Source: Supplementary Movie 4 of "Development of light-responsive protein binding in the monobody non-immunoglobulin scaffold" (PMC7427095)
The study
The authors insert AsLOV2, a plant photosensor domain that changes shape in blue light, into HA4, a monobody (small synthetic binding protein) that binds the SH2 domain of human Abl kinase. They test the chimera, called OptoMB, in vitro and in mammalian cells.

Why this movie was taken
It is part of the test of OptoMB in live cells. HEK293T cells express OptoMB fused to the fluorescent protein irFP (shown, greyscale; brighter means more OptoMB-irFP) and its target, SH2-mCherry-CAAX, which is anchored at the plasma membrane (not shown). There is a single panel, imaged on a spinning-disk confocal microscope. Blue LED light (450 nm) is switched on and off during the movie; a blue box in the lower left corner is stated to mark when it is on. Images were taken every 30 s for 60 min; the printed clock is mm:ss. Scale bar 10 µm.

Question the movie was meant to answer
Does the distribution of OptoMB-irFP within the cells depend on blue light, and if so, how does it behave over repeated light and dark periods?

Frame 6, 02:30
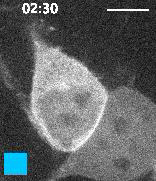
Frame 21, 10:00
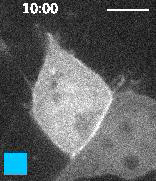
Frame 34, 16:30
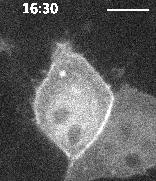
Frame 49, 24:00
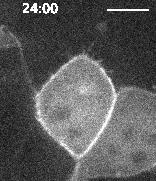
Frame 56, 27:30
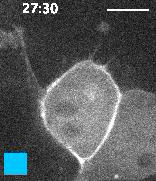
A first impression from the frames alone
A light-resistant rim of OptoMB remains at the cell-cell contact in both light periods. Seen: when the free membrane loses most of its rim, a thin line stays along the neighbour contact (10:00-15:00 and 30:30-41:00). The neighbour shows no comparable rim on its own free edge, so the line probably belongs to the central cell. Known: HA4 was reported to compete with phosphotyrosine ligands for the Abl SH2 domain, and contacts can be rich in phosphotyrosine. Inference, several options: residual lit-state binding made visible by abundant anchor; a steeper or folded membrane there; or SH2-CAAX, freed from the monobody, gathering on phosphotyrosine proteins at the contact and holding weakly bound OptoMB nearby. The last option would mean that the switch also changes where the target goes.

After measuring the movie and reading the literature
Light-switched binder visibly lingers at a cell contact
When blue light makes a protein binder let go of the membrane in the one cell filmed, a thin bright line stays where that cell touches its neighbour; incomplete release, seen more easily against a glowing neighbour, probably explains most of it, though some extra retention at the contact cannot be ruled out.

This is one contact of one cell, and the test that would settle its cause, the ratio of OptoMB to its anchor over time, cannot be run because the anchor channel is not in the movie.

OptoMB should leave the membrane in blue light. It does, but a thin line stays where the cell touches a large neighbour. With the outline tracked, the contact ridge stands 82-89 grey levels above cytosol in darkness and 33-42 in light, above 10 levels in 44 of 44 settled lit frames over 2 of 2 light periods. The upper free edge exceeds 10 in 10 of 44 and the lower-left in 3 of 44. Corrected for clipping, the contact keeps about 40-50% of its dark height. The line is brighter than either interior, so summed blur does not make it. The neighbour has little rim and no anchor rim, so the line is most likely the central cell's.

The cause is inferred. I favour incomplete release, best seen at the contact (65%). Beside dark medium, a rim kept at half strength would stand 13.5 levels high; beside the neighbour, 25.5. Even before light, with anchor looking about equal at contact and upper edge in the single image, the contact ridge is 1.6 times higher. Incomplete release is plausible: 1 mW/cm2 and a 55 s lifetime predict 25-43% unconverted protein (constants from memory). Beads also release incompletely. A second stretch, the lower-left edge, kept its rim for about two and a half minutes of the first light period.

Several measurements go against a uniform residue. No single retained fraction fits all edges. Both edge models give more retention at the contact: 0.54-0.64 against 0.29-0.41, or about 0.44 against 0.1-0.2. The residual also climbs gradually inside the contact. Free-edge values depend strongly on the model, so a true excess at the contact remains open.

The striking idea, freed SH2 gathering on phosphotyrosine at the contact, has a biochemical basis but little support. Its late rise in light is matched by the free edge, and there is no overshoot when darkness returns. I give it 5-6%.

The nearest paper is the source itself: Fig. 5c shows the residual rim in this very cell, undescribed, while the plots follow only cytosol. What is left as new is its measurement through both light periods.

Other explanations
1. Light-freed SH2-CAAX gathers on phosphotyrosine proteins at the contact and holds OptoMB. For: HA4 competes with pY peptide for Abl SH2; fitted retention is higher at the contact; a late rise at the contact in light 2 (0.56/min, p 0.01). Against: the free upper edge rises equally (0.62/min); the contact first falls (64 to 35 in light 1, 55 to 31 in light 2); no overshoot on return to dark, contact/upper 1.52 early against 1.74 late, and 1.18 against 1.33. Contact/lower-left is high early in dark1 (4.0 against 2.0), but because the lower-left recovers slowly. SH2 occupied by pY should also exclude HA4 (inference). A shift faster than 30 s is not excluded. 6%.
2. Truly greater retention at the contact from another cause (local rebinding, folding, uneven light). For: both edge models. Not testable without a membrane marker. 17%.
3. More anchor at the contact. For: highest dark irFP ridge. Against: mCherry looks about equal there and at the upper edge (one image, by eye), and simple binding would scale lit and dark alike. 7%.
4. Neighbour's own membrane. Against: 5-11 levels on its free edge, no mCherry rim. 4%.
5. Pure overlap of two cytosols: excluded, -1.8 predicted. <1%.
6. Clipping: real but small; it does not create the line.

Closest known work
Nearest: PMC7427095 (the source, opened). Same cell; the residual rim is visible in Fig. 5c but not described or measured. Left as new: the measurement that the line lasts through 2 of 2 light periods at about 40-50% of its dark height.
PMC7426870 (OptoNB companion, opened in passages): same type of assay, AsLOV2-nanobody and mCherry-CAAX; GG15 affinity falls only from 530 nM to 2.5-3.1 uM, so partial release would be expected. No contact comparison in the passages read.
PMC11666773 (opened in passages): HA4 used as a pY-peptide competitor of Abl SH2; basis of the SH2 rival, no OptoMB imaging.
PMC4841779 (opened in passages): live SH2 recruitment to the basal membrane, NCK1 SH2 at focal-adhesion-like sites; no monobody.
7 searches returned no paper describing a light-resistant OptoMB rim at contacts.

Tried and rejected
First radial tracing leaked into the neighbour; replaced. A fit tying rim and step together and a crude gradient-aligned neighbour edge gave false or inflated rims (23-33 levels in the nearly rimless neighbour), so absolute free-edge amplitudes are not trusted. Smooth neighbour contour: failed in a check, worked in a check. Bead octants near a second bead rejected, because that bead contaminates the maxima. Duplicated frames: none. mCherry could not be measured along the contour, as the figure was not available to scripts; judged by eye.

